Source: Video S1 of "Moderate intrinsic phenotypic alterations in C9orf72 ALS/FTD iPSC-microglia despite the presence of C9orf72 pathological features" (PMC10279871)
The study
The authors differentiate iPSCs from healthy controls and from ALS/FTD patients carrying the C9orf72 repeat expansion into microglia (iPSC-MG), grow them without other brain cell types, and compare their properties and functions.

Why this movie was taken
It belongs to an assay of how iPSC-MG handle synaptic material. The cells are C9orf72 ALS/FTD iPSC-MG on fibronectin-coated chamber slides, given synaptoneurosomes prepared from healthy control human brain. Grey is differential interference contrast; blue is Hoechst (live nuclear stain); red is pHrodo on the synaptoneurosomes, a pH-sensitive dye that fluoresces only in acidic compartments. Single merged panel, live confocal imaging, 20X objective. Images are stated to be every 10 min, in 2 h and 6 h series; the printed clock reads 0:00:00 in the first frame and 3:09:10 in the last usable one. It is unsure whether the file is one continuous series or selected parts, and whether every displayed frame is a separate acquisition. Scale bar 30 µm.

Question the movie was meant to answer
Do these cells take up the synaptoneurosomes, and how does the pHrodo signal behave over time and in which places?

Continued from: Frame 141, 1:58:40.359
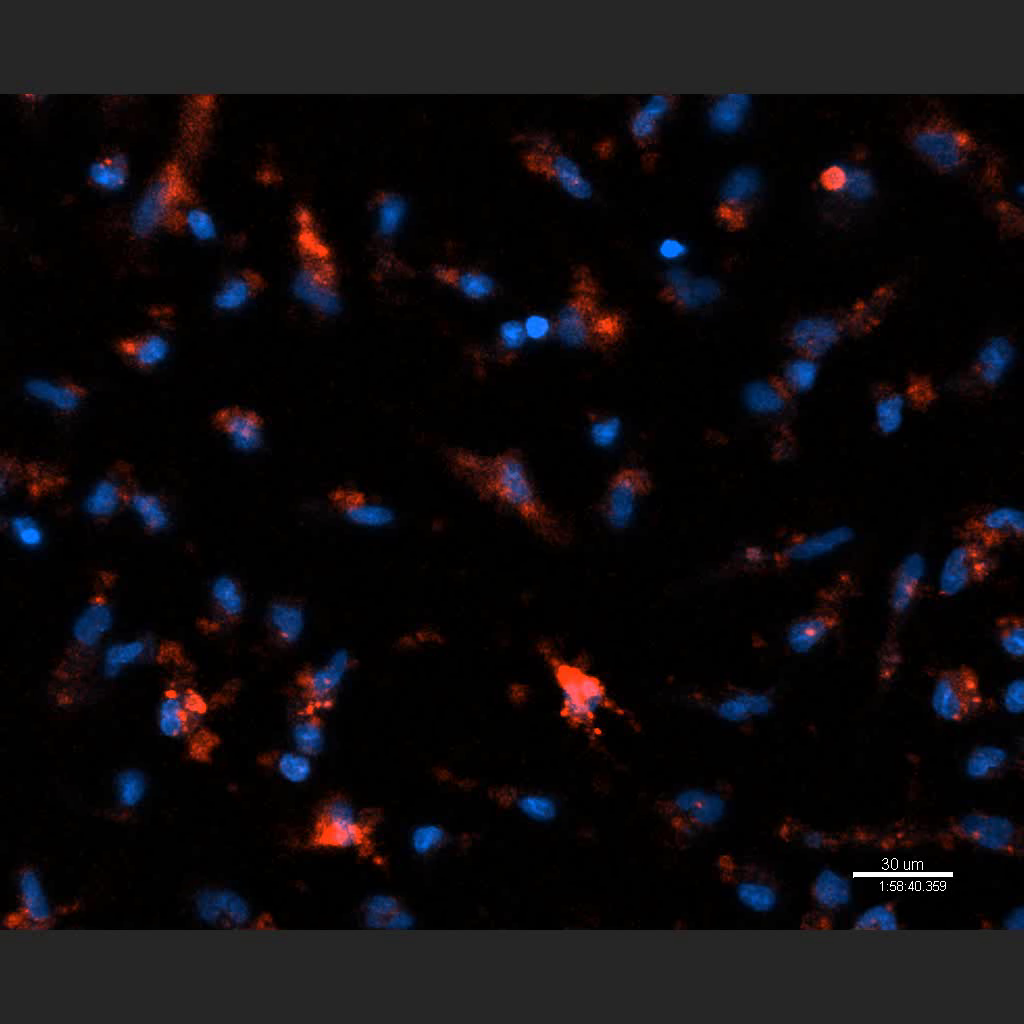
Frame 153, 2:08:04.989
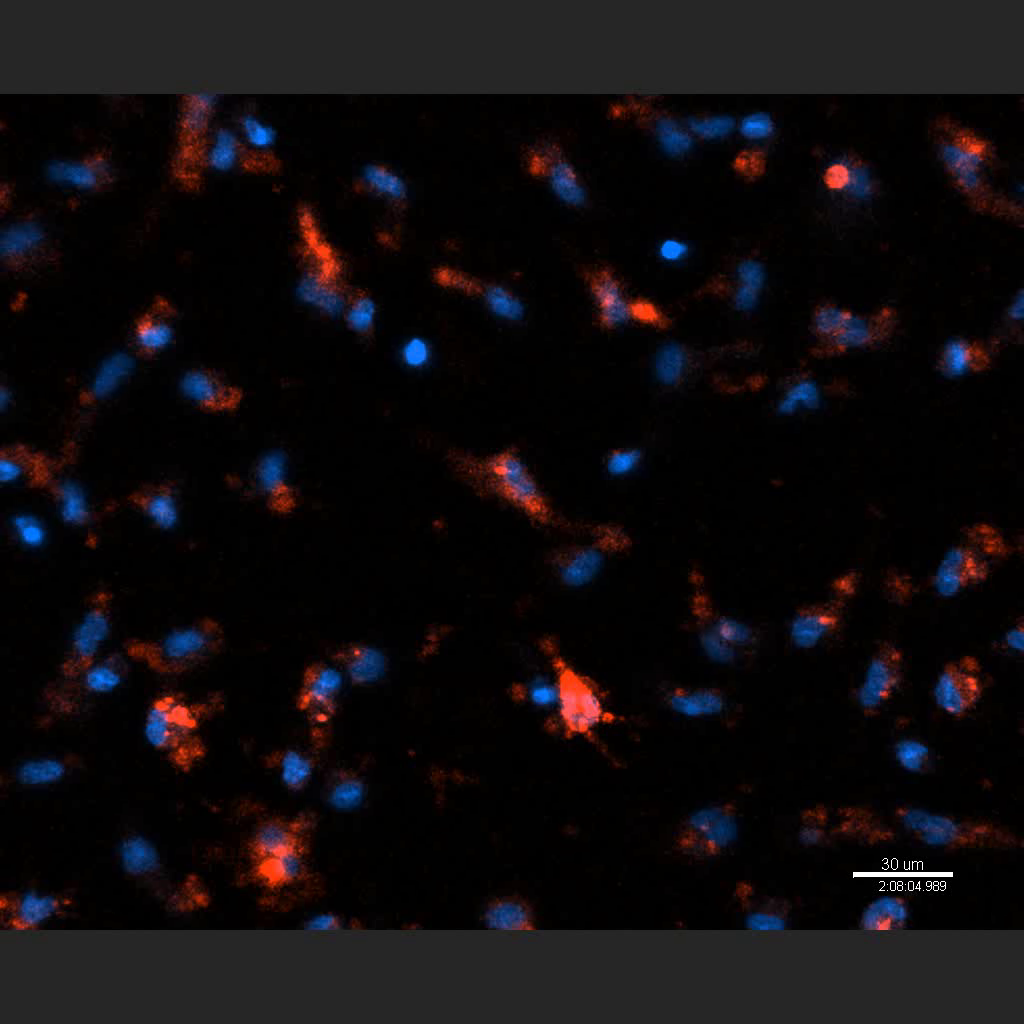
The microglia are again carrying acidified cargo as they move, and pHrodo continues to spread through the culture: about three quarters of nuclei now have adjacent signal, and total signal rises by roughly a tenth. The few brightest cells do not gain share, so most cells are loading, not just a few. The upper central cell gives a good example of cargo moving with its cell: its nucleus appears to move about 15 µm and its brightest spot about 13 µm with it, becoming more compact, as expected of a phagosome inside a migrating cell. The central cell barely moves but gains a brighter spot over its nucleus, fitting further acidification or clustering.

In the lower central cell, pHrodo now fills most of the body over the nucleus and there are fewer separate puncta, so the suggested budding gains no support. A second, smaller nucleus now lies against it, perhaps a microglia inspecting its neighbour.

A dying-type nucleus has left the upper central group, and a similar one lies about 37 µm away without adjacent pHrodo or a touching nucleus. If they are the same, drift or its own motility becomes more plausible than dragging.

All this appears by 2:00, followed by a held image.

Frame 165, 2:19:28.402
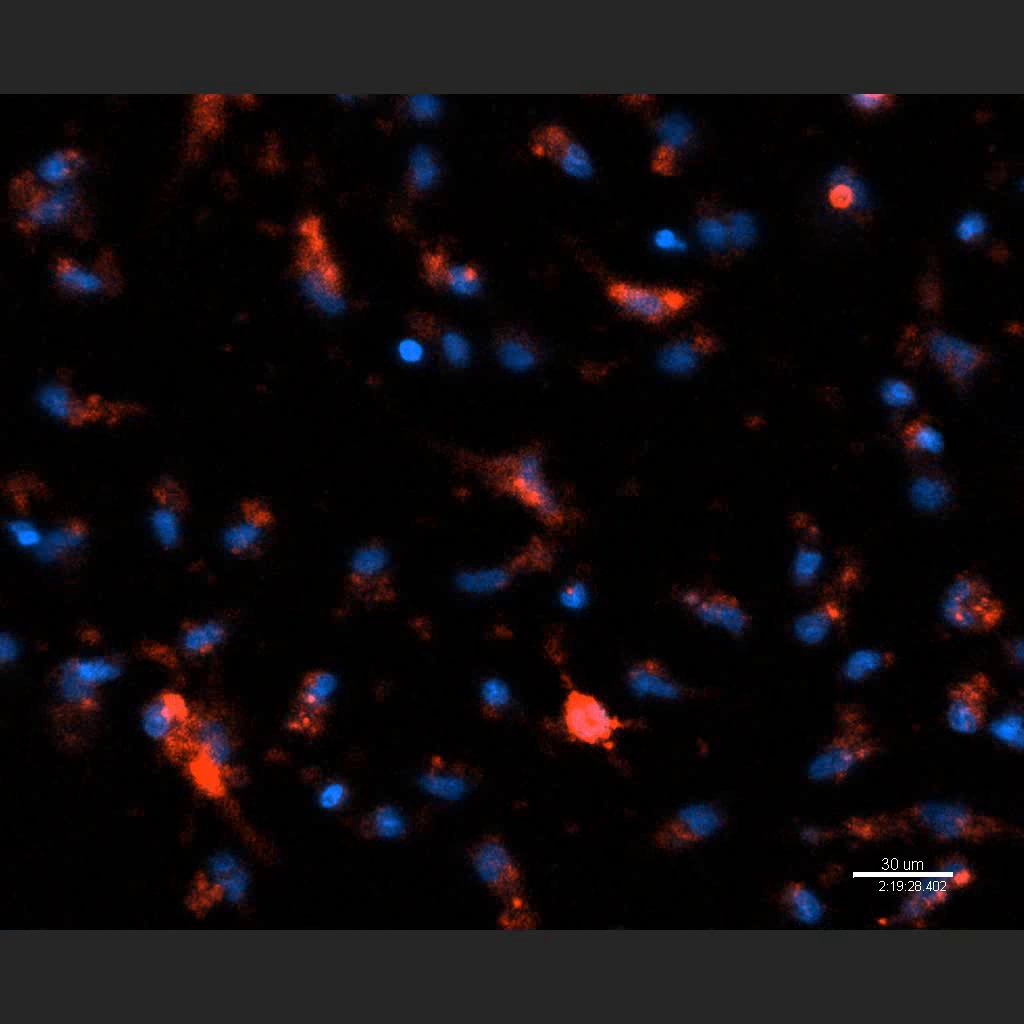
The microglia are carrying acidified cargo over longer distances, and two heavily loaded cells now meet. What is probably the bottom cell advances about 22 µm by 2:09, then another 15 µm after a held image. Its nucleus leads, the bright pHrodo mass follows, and a faint tail trails behind, as expected of a polarised crawling cell. Its signal now adjoins the lower-left cell's cluster; contact is likely, but cargo exchange or fusion is not shown.

In the lower central cell, the large mass rounds up over its nucleus to about 15 µm and loses most peripheral puncta, fitting body contraction around retained cargo. The small neighbouring nucleus no longer touches it, so any inspection was brief. At upper right, the round body now overlies its nucleus, strengthening its cell association. The upper central cell carries pHrodo at both ends of its nucleus.

The two dying-type nuclei barely move, which gives no support to self-motility. Other nuclei lie nearby, but engulfment remains unproven.

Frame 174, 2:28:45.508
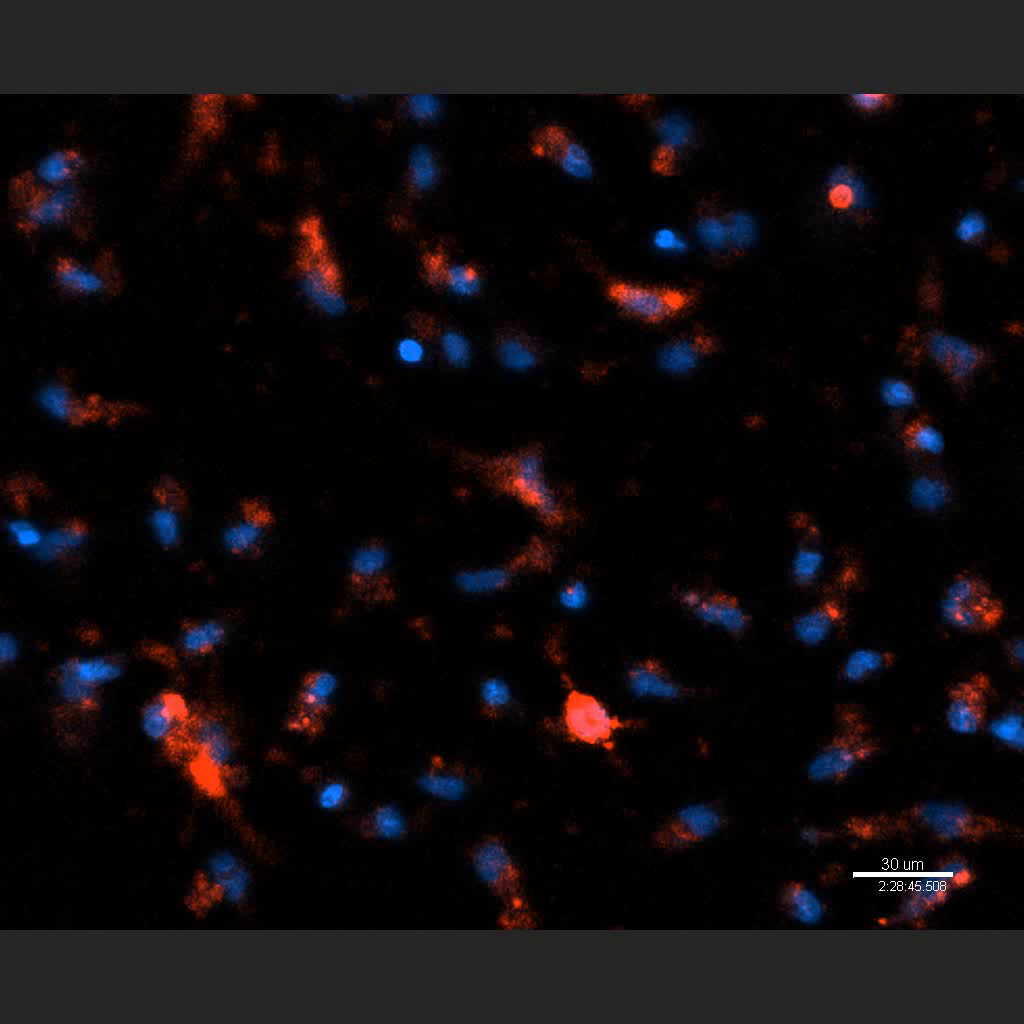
The microglia show no detectable change over these nine minutes, and as in the earlier static stretches, this most likely reflects one acquisition held on screen while the clock ran on. The large acidic mass keeps its rounded outline over the nucleus of the lower central cell, along with the fine pHrodo-positive extensions around it. The bottom cell, which had just advanced about 15 µm, is equally fixed against the lower-left cluster, even to its faint tail. A crawling cell would hardly stop so completely, and phagosomes in a resting cell would still be expected to jostle.

The interval therefore cannot show whether the two loaded cells stay in contact, exchange cargo or separate, nor whether the rounded cell is retaining, degrading or releasing its contents. The steady pHrodo is not evidence of a plateau, and the unchanged dying-type nuclei say nothing about whether their neighbours were engaging them.

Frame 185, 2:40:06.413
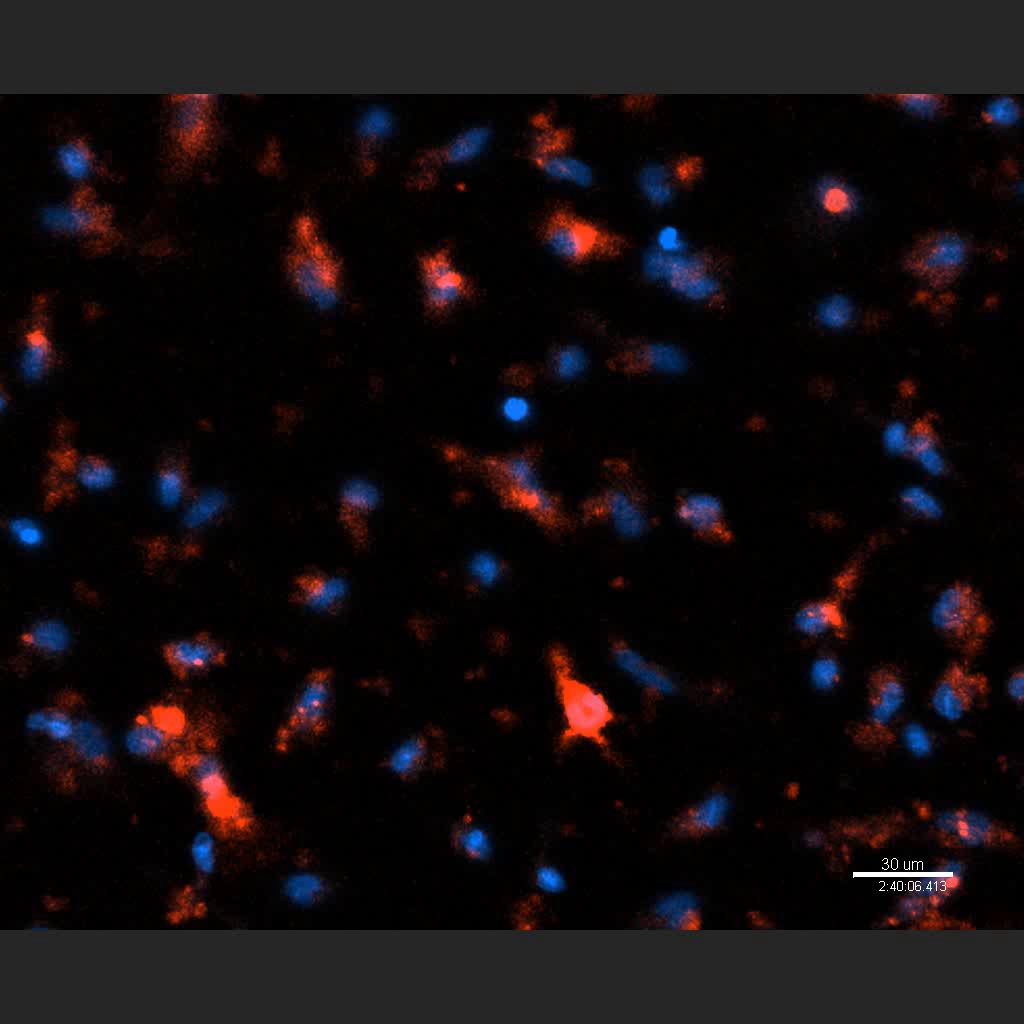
The microglia are carrying their acidified cargo through active shape change and migration. The upper central cell moves about 15 µm in each of two steps, one by 2:30 and one by 2:40, with a held image between. Its pHrodo shifts from both ends of the nucleus to one compact mass on the trailing side, as if phagosomes gathered behind the advancing nucleus.

In the lower central cell, the nucleus barely moves while a faint, thread-like extension thickens and brightens into a pHrodo-filled process roughly 15–20 µm long by 2:30; by 2:40 it is broader and the rounded body is angular. Acidic material that follows the cell's shape argues strongly for internalised cargo, probably many vesicles, although leaked dye is possible.

The two loaded lower-left cells draw apart by several micrometres, each keeping its nucleus and bright mass, so their contact produced no visible fusion.

One dying-type nucleus travels about 36 µm with a faint pHrodo patch that stays about 10 µm away. What may be the same neighbouring nucleus ends farther off, about 20 µm, so either a carrying microglia or the round cell's own motility, with its own cargo, would fit; engulfment remains unproven. The other stays put as nuclei close in.

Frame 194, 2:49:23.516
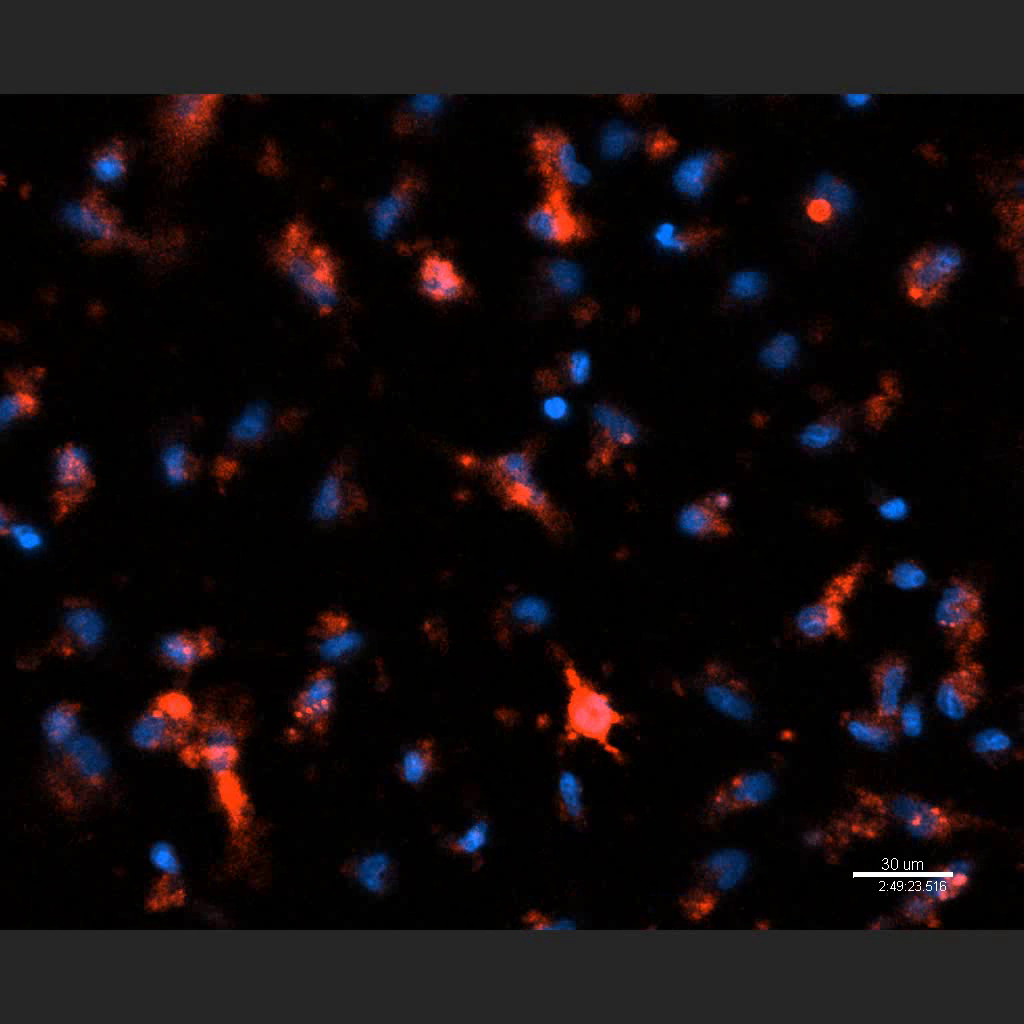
The microglia keep moving acidified cargo within changing bodies, and loading is still rising: total pHrodo grows by about 7% since 2:40, and roughly four in five nuclei have adjacent signal. In the central cell, whose nucleus barely moves, a pHrodo spot in its side process brightens by about half and lies about 7 µm closer to the nucleus, fitting inward transport, though process shortening could also do this. At upper right, the smooth round body keeps its size but shifts from over its nucleus to the edge, as a vacuole-like phagosome might.

The lower central cell barely travels but reshapes its pHrodo-filled processes, supporting internalised cargo. The lower-left pair is close again: the bottom cell's nucleus moves about 6 µm toward its partner while its pHrodo mass stretches the other way, so their separation was brief. The upper central cell's pHrodo now adjoins another cell's patch, without demonstrated exchange.

One dying-type nucleus moves about 12 µm with a faint pHrodo patch, which fits carrying or its own motility. The other stays put as the crowding nuclei leave, disfavouring their engulfment of it.

All this appears in one new image at 2:49, about nine minutes after the last, so the order is unknown.

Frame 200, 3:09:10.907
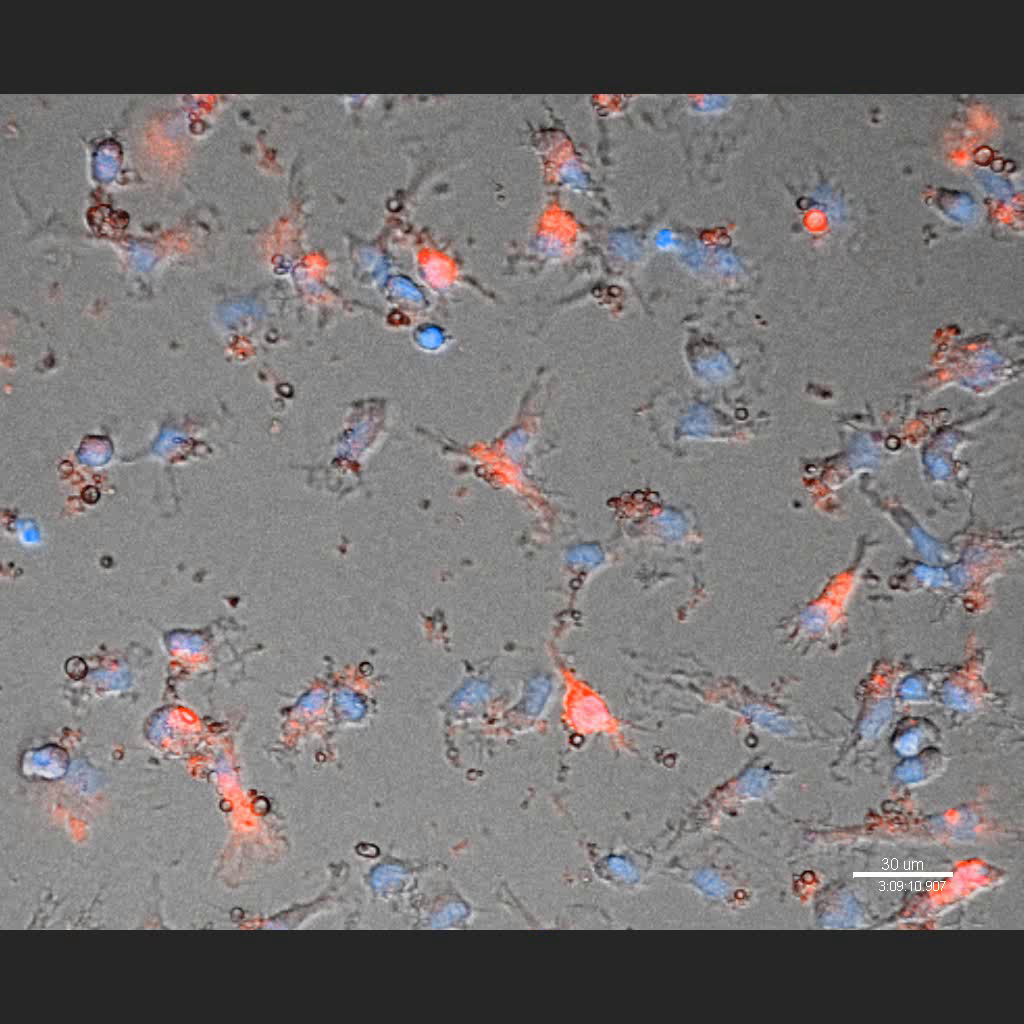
The microglia now show cargo acidified inside their bodies, because DIC has returned and outlines the cells. In the lower central cell, which barely moved, pHrodo fills the angular body and tapering process within the cell outline. In the rounded lower-left cell, it fills a sharply bounded oval within the body, probably a large phagosome. The central cell carries pHrodo into its branches.

Compared with 0:30, shown in DIC at the same background brightness, loading has risen strongly: pHrodo adjoins about three quarters of nuclei instead of one in ten, over about thirty times the area. Amounts per cell remain uneven, and dark rings and weakly labelled clusters still sit at many cell edges, probably surface-bound and a remaining supply. At upper right, the bright round body has a ring outline beside an unlabelled ring, fitting selective acidification, although it could itself be a particle.

The crawling cell's mass shifts about 7 µm away from the lower-left cell, toward a broad fan resembling a lamella. Its presumed tail may therefore have become a new front.

One dying-type nucleus lies between two microglia without a visible cup; the other has left its site and cannot be traced securely.

The last new image was at 2:49 and lacked DIC, so whether signal rose or levelled off over these twenty minutes cannot be judged.

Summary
Microglia crawl and probe with actin-driven processes, internalise synaptic fragments and acidify them in phagosomes that fuse with lysosomes. pHrodo reports that acidification, not binding. At 0:00 most of these patient-derived microglia were nearly dark; by 0:30 about one nucleus in ten had adjacent signal. From 0:40 to 2:49, compared without DIC, total pHrodo rose in every new image, about eightfold and without levelling off, and nuclei with adjacent signal went from a fifth to three quarters by 2:00 and about four fifths by 2:40. Continued uptake, acidification and clustering of phagosomes would all contribute. Amounts stayed uneven: a lower central cell held or contacted a mass 15–18 µm wide from 1:20, mass and nucleus moved together by 1:39, and its process filled with pHrodo by 2:30. In the upper-left cell, whose nucleus barely moved, the pHrodo centre drew in from about 26 µm to 7 µm from the nucleus between 0:40 and 2:49. At 3:09 DIC showed signal inside several cell outlines, while dark or weakly labelled particles remained at many cell edges. New images came about every ten minutes and were held between, so faster steps are hidden.

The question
Largely answered for the culture, not for each spot. Uptake is strongly supported: pHrodo moves with nuclei (1:39, 2:00, 2:19), follows cell shape (2:30–2:40) and lies within DIC outlines (3:09). The signal starts sparse, then climbs steadily to 2:49 and spreads to most cells; the five brightest cells hold a fairly constant fifth to third of it, and a stationary particle near the lower central cell stays roughly constant from 0:50 to 2:00, so display scaling is an unlikely cause. No plateau appears by 2:49. Signal concentrates beside or over nuclei, sometimes in processes or behind an advancing nucleus. Isolated patches and rings at cell edges may be surface-bound. Without z-sections, lysosome markers or an uptake-blocked control, such as cytochalasin D, which abolished synaptoneurosome uptake in other iPSC-microglia (PMC12238831), internalisation is not proven for each spot, and uptake cannot be separated from acidification. With no control cells shown, the movie cannot reveal a C9orf72 effect.

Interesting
1. Some cells fill with pHrodo, including the lower central cell's process (2:30–3:09), while most neighbours gain only puncta. They may be highly phagocytic, or their lysosomes may leak, although dye reaching neutral cytosol should dim. Unevenness is clear, its cause is not. Test with LAMP1 and galectin-3 reporters, plus a viability dye.

2. Two compact, bright nuclei behave differently. One, fragmented at 0:00, stays within about 8 µm to 2:49 beside passing microglia without visible engulfment, as a dead cell might. The other, in a smooth round body, appears to move 30 µm or more in single ten-minute steps (1:39, 2:00), the second ending with no cell touching it, so it may be a living rounded cell rather than carried prey. Confidence is moderate for the contrast, low for identity between images. Test with annexin V, a viability dye and faster imaging.

3. A smooth round body 7–8 µm wide appears fully bright at 0:50 and hardly changes in brightness to 2:49, while total signal rises more than fivefold; it later travels with a faint nucleus and at 3:09 lies beside an unlabelled ring. It may be an already acidified phagosome beside an uningested particle, or a strongly labelled particle stuck to the cell. Confidence is moderate that the two differ, low on why. Test with z-stacks, a pH-insensitive second label and bafilomycin.

